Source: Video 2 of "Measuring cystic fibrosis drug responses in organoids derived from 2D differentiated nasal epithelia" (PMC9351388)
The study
The authors grow human nasal epithelial cells from nasal brushings, differentiate them as a flat layer at an air–liquid interface, break the layer into fragments and embed these in Matrigel, where they form 3D organoids with a lumen. They use the organoids to test the function of CFTR, the anion channel defective in cystic fibrosis, and responses to CFTR drugs.

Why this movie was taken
It shows the forskolin assay in organoids made this way from a healthy control donor; a companion movie shows organoids passaged by mechanical disruption. Forskolin is used to stimulate CFTR (5 µM in the matching figure; the movie caption gives no dose). Organoids are stained with calcein green AM (green), so the epithelium is seen against a dark background. Single panel, confocal, low-power objective (2.5× or 5×), 37 °C. The assay is imaged every 15 min for 2 h, which fits the 9 frames; no clock or scale bar is visible.

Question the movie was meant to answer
What happens to the size and shape of the organoids after forskolin, and how do individual organoids in the same culture compare?

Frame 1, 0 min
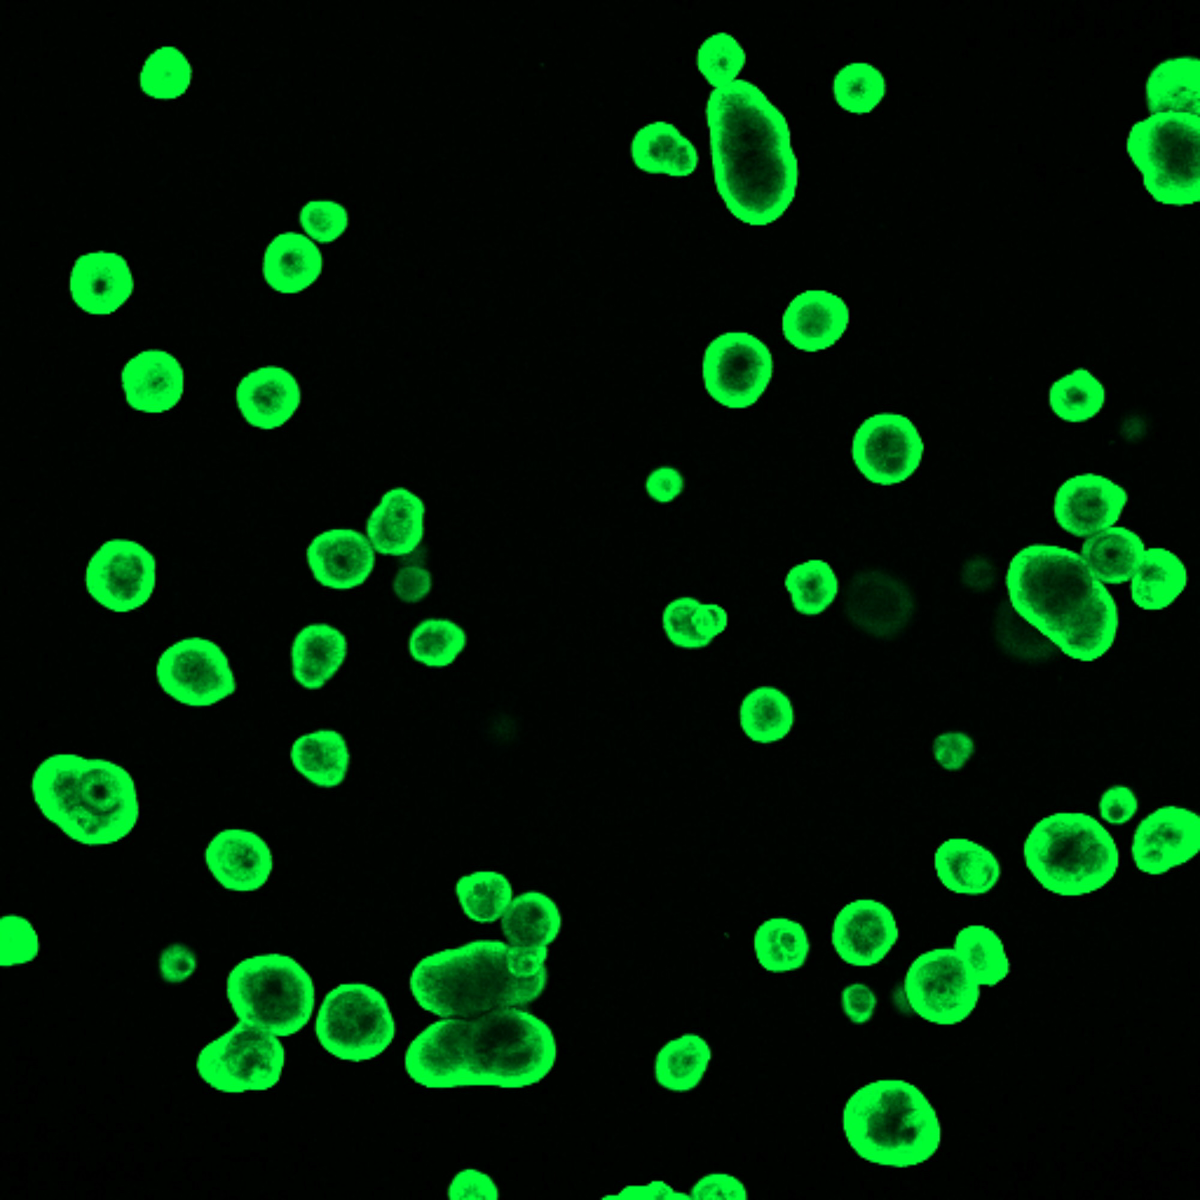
Each organoid is a closed sac of nasal epithelium in Matrigel, its polarised cells joined by tight junctions around a fluid-filled lumen. In airway organoids of this kind the apical membrane, which carries CFTR, normally faces that lumen. Forskolin activates adenylyl cyclase; the resulting cAMP activates PKA, which phosphorylates CFTR and opens it. Chloride and bicarbonate then leave through the apical membrane, resupplied in part by basolateral NKCC1, while sodium follows between the cells and water follows by osmosis. Because the sac is sealed, secretion should inflate it, so swelling reads out CFTR function, here in a donor with working channels.

At this starting point the epithelium is alive, since living cells cleave calcein AM and retain the dye, and most organoids are compact. Many small, round ones have a thick wall around a narrow, darker lumen, and a few look nearly solid in this optical section. Others already hold substantial fluid: the large elongated sacs have wide, dark lumens, perhaps from basal secretion or from fusion, which their lobed outlines suggest. Some contain inner rings or partitions, probably separate lumens or folded epithelium. The culture therefore enters the assay with varied sizes and geometries, so each organoid must be compared with its own starting size.

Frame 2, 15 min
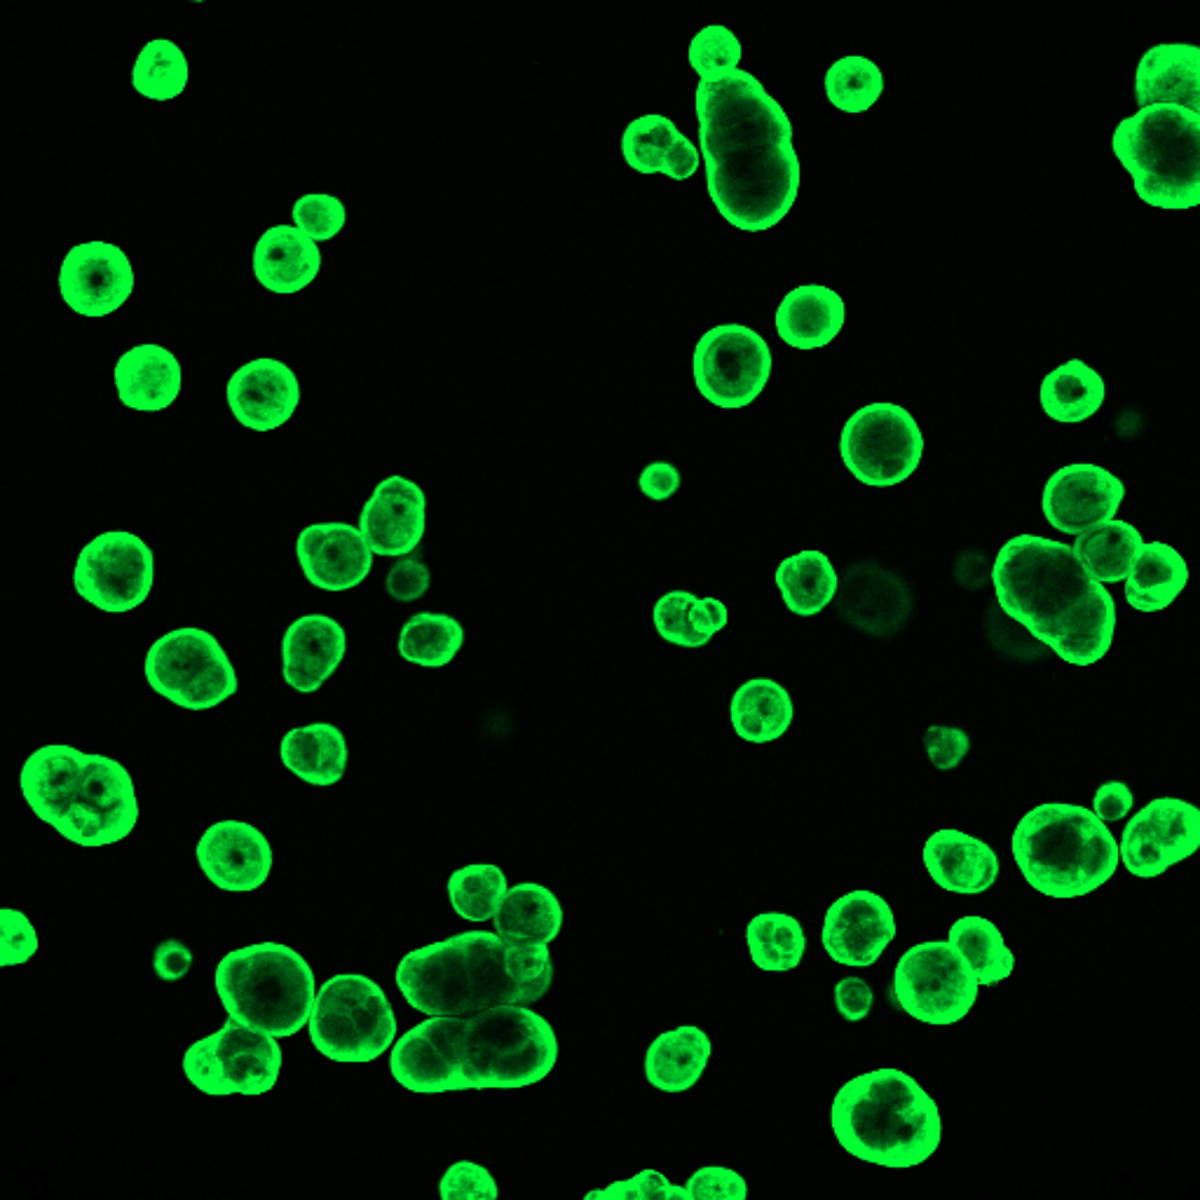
Fluid secretion is already inflating the organoids. Nearly every one is larger than at the start, and several round ones have widened by about 15–18% in diameter, or a third in cross-sectional area. Proliferation could not enlarge so many organoids in 15 minutes, so the likely cause is CFTR-driven chloride and bicarbonate secretion drawing water into the sealed lumens. In many, the lumen has opened into a wider, darker space. The wall is clearly thinner mainly in round sacs that already had a wide lumen, as expected if their cells flatten under pressure; in compact ones the saturated calcein hides any thinning.

Inflation also exposes internal structure. Thin septa now divide several organoids, and the tall sac that looked like a single cavity has a waist and a cross-wall. This strengthens the idea of separate or fused lumens, whose shared walls are probably being stretched and pressed thin, although a shift in the optical section could contribute.

The response is uneven. Some compact round organoids widen by only 5–7%, and the large, already distended sacs by about 8–13%, so starting size and shape alone do not set the rate.

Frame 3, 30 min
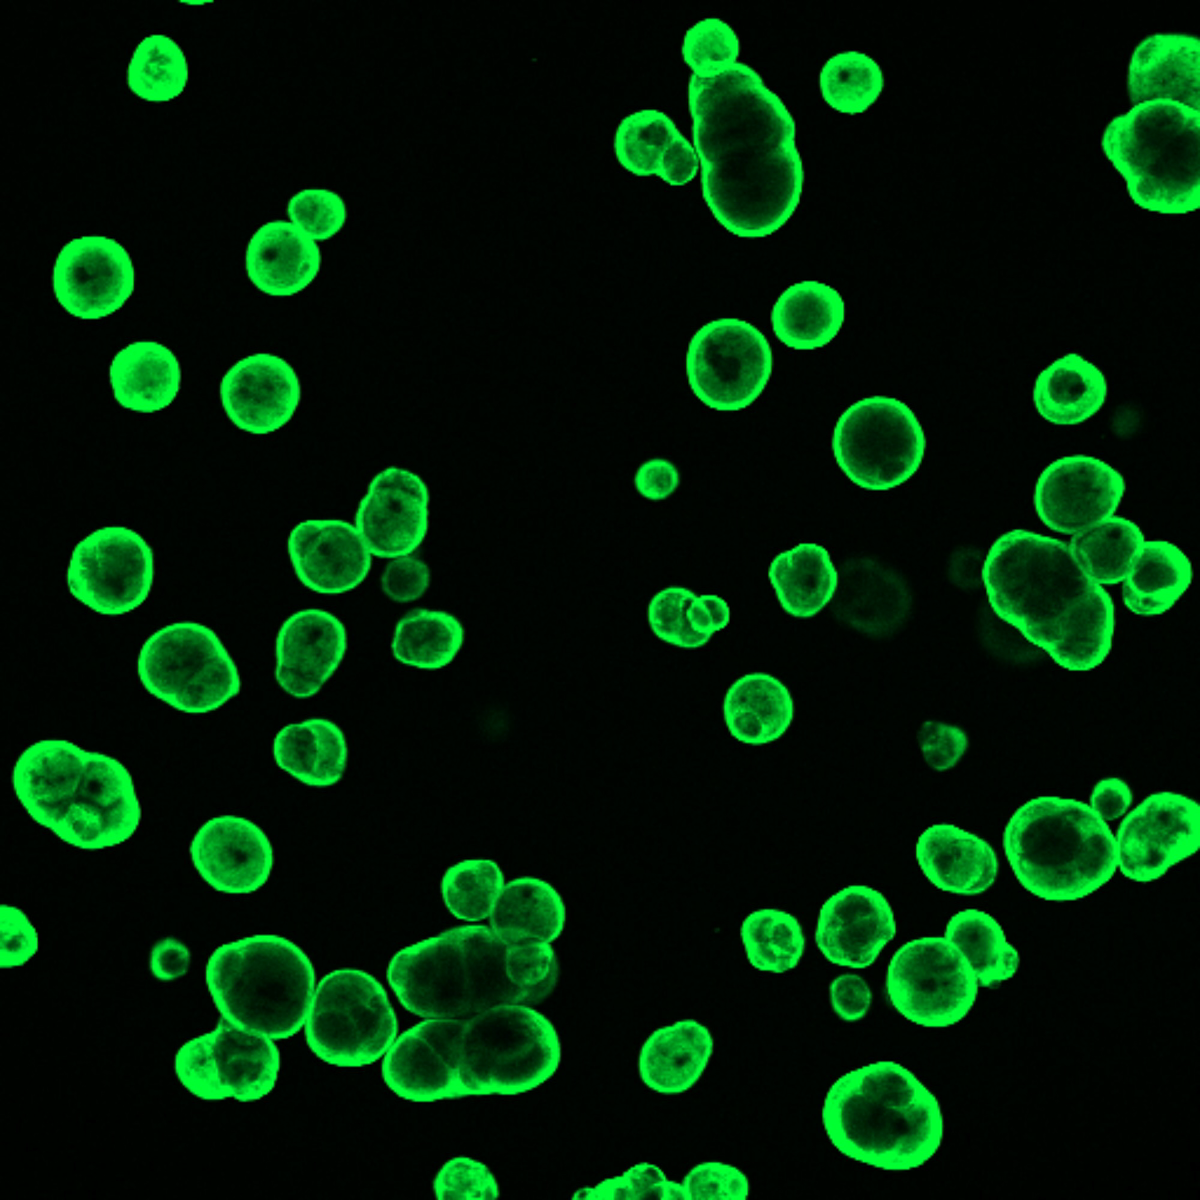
CFTR-driven secretion probably continues, because nearly every organoid has enlarged again and none has collapsed or lost its calcein. Several round ones have widened by another 9–11%, against 15–18% in the first interval. That need not mean the channels are closing: if these sacs are near-spherical, the smaller step still adds about the same volume, so fluid may be entering at a fairly steady rate.

The epithelium is stretching to hold this fluid. Single-cavity organoids have thinner rims and stay smooth and round, as expected under even pressure. Multi-chambered ones keep their waists and septa, so their lumens have not visibly merged.

The large sacs have also widened, mostly by 6–10%, so their lag behind the round organoids has narrowed. Small size does not prevent a response: the smallest irregular organoid has widened by about 8%, close to the culture's typical step. The slowest are a few compact round organoids, at 5–6%. They may have fewer secreting cells, poorer polarity or a leakier seal, but the frames cannot separate these.

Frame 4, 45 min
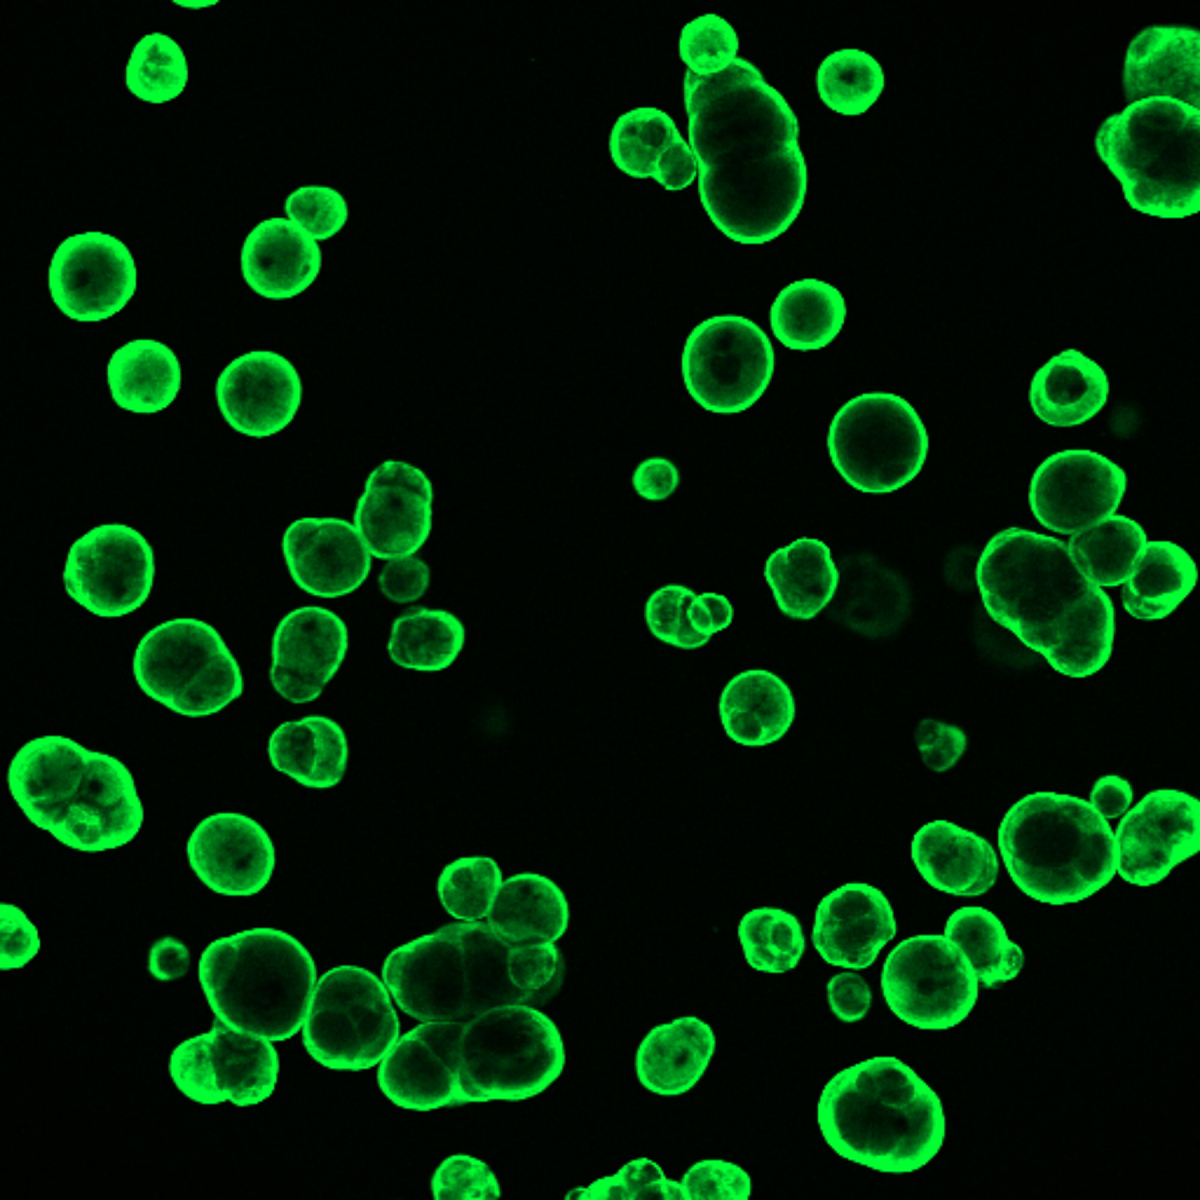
CFTR-driven secretion is probably still filling the lumens: nearly every organoid has grown again, and none has deflated or lost its calcein. Most round ones have widened by about 5–9%, less than in either earlier interval. Taken with those earlier steps, and treating the sacs as near-spheres, this still fits an almost unchanged volume gain in the fastest, so the slowing in diameter alone doesn't show that the channels are closing or the wall is resisting.

Most large sacs have now caught up, widening by roughly 6–8%, so having plenty of fluid at the start did not prevent further filling. Their epithelium forms thin, smooth rims, probably because the cells are being stretched flat.

Septa persist and stand out more clearly in several multi-chambered organoids, so their chambers seem to inflate as separate compartments. The lobed, thick-walled organoid has widened by only about 5–6%, and one small, dense organoid by under 4% after a brisk start. The smallest irregular one still gains 4–7%, so size alone does not predict the response; differences in secretion, sealing or wall structure could.

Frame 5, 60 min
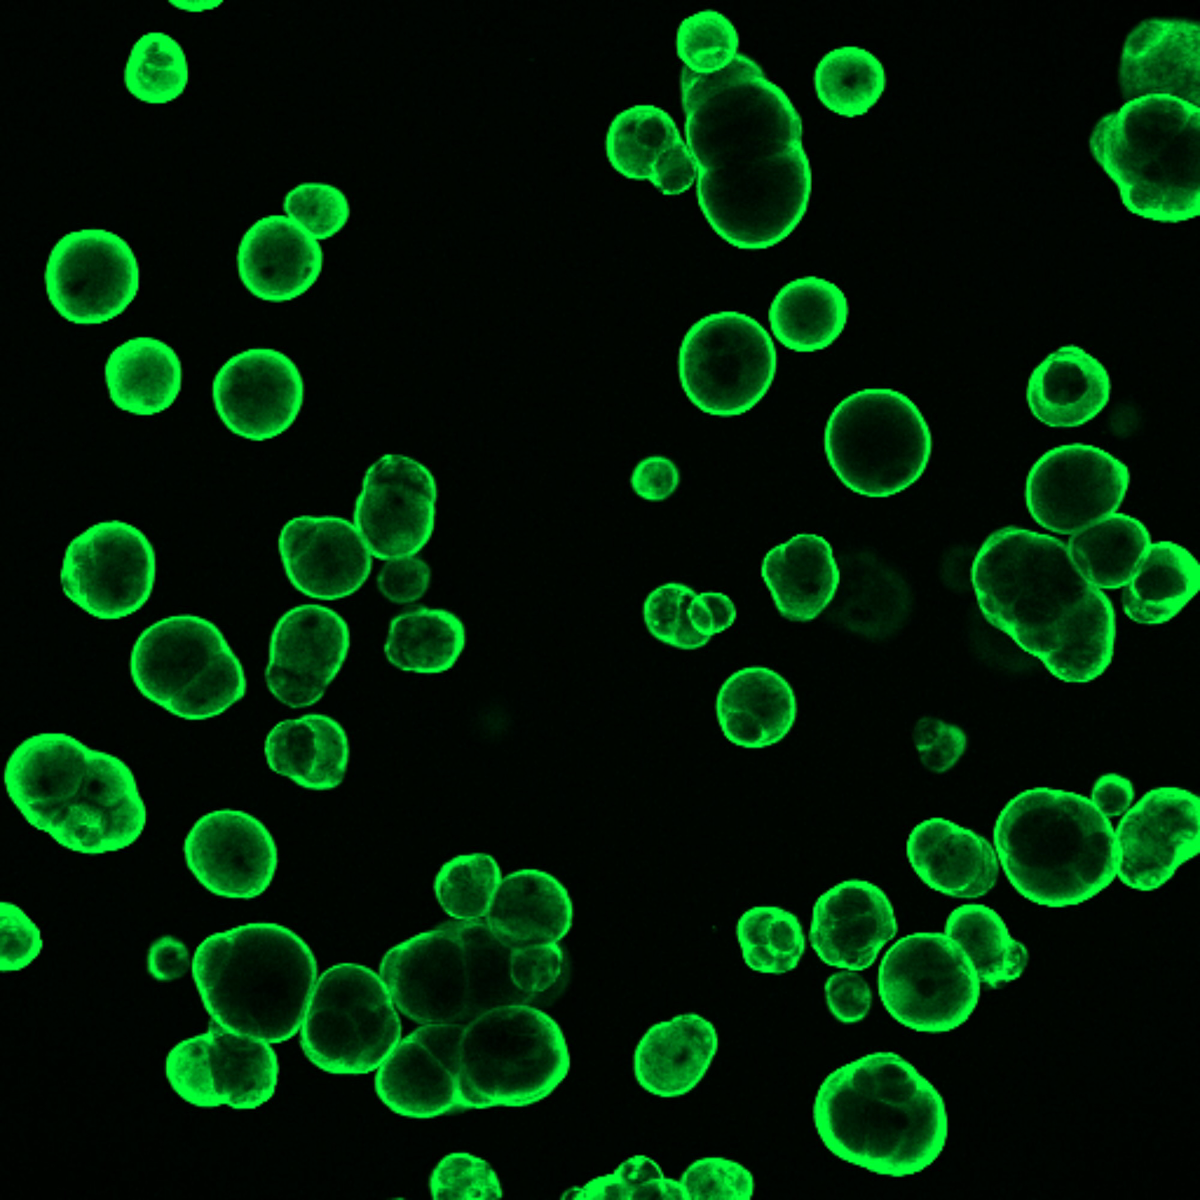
CFTR-driven secretion probably continues at close to its earlier rate in the best responders: many round organoids have widened by another 5–7%, most large sacs by 5–6%, and none has deflated. For near-spheres in the fastest group, that adds about as much volume as the previous interval. Cell number can hardly change in an hour, so near-linear filling suggests that each cell's net secretion there has stayed fairly steady, with neither a strong decline in CFTR activity nor a major leak.

The epithelium pays for this by spreading. The fastest-growing single-cavity sacs are about 50% wider than at the start, which more than doubles their surface, and their rims are now thin, as expected if the same cells are flattening. In several ovals near the centre, one side of the wall has become dim and speckled while the rest stays bright. Those cells may be thinner or losing calcein; the frames cannot tell which.

Where inflated neighbours meet, their walls press together yet stay distinct, and internal septa persist, so no lumens visibly merge. The small organoid with a thick wall and round central lumen has kept pace at about 6%, whereas the lobed one gains about 4% and a small dense one only 2%.

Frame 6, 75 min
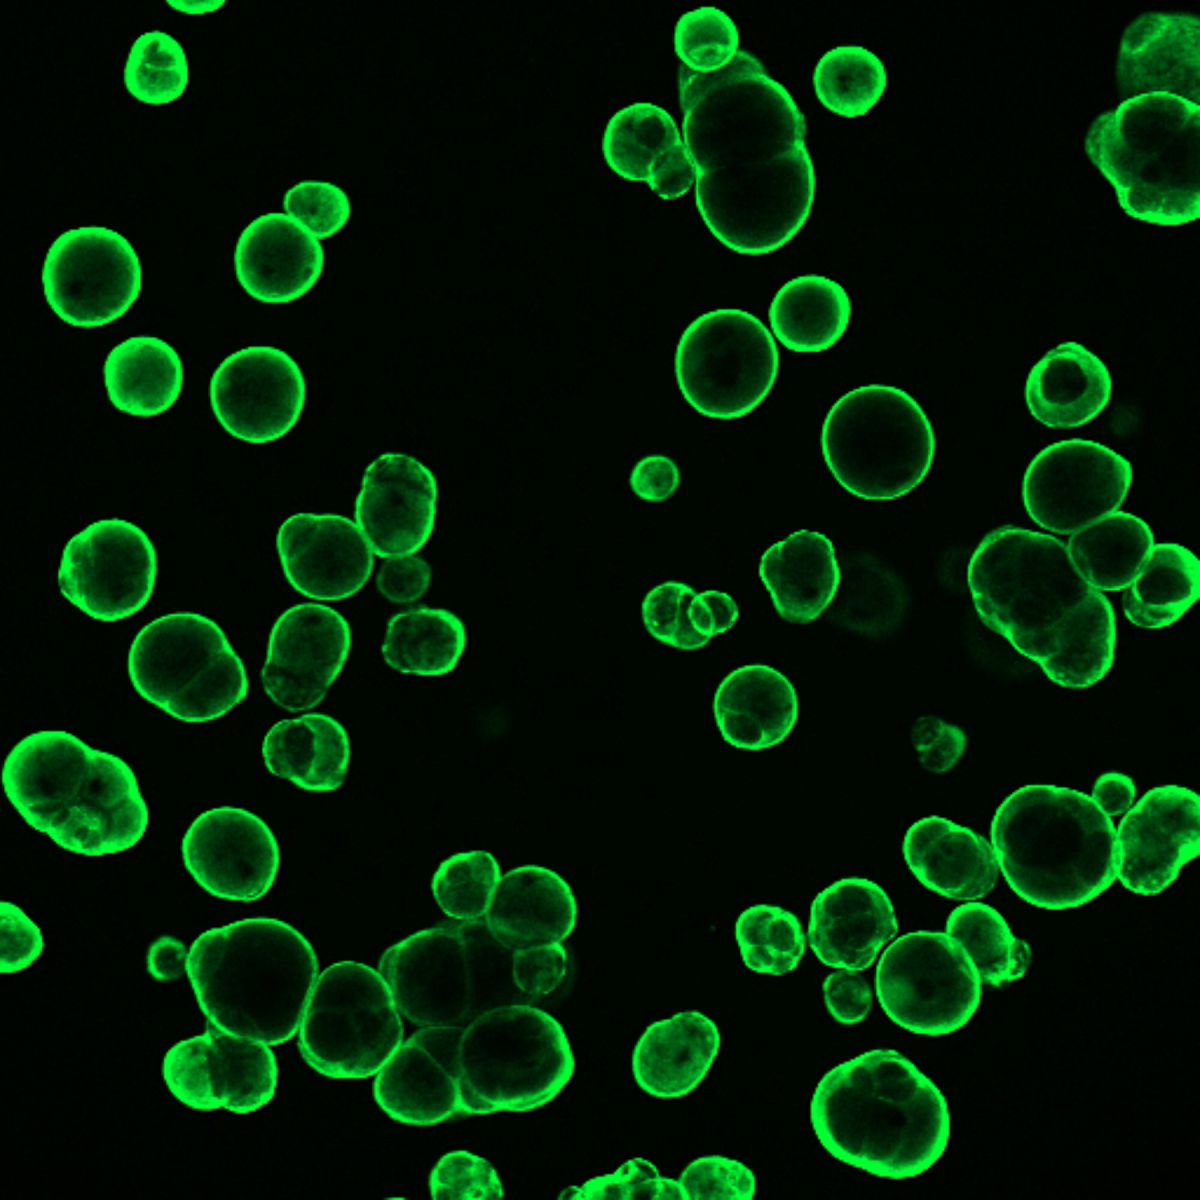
CFTR-driven secretion probably goes on filling the best-responding lumens with little loss of pace: many single-cavity organoids have widened by another 5–6%, and many others by 3–5%. For near-spheres in the faster group, that adds about the same volume as the previous interval. None has visibly burst or deflated, so the epithelium still holds its seal while the surface of these sacs grows by roughly another 10%, probably through further cell flattening rather than division. Several small round organoids gain only 1–3%, so net filling is already slowing in part of the culture.

The inflating sacs are also closing in on their neighbours. In the lower cluster, a large sac has expanded until it meets a small, round organoid that was barely separate before, which suggests the Matrigel between them yields. Both keep their own walls.

The septum in the two-chambered organoid remains nearly straight as both sides enlarge, which would fit similar pressures in its compartments, though a single section cannot prove this. The smallest irregular organoid now adds at most about 2%, after clear early swelling.

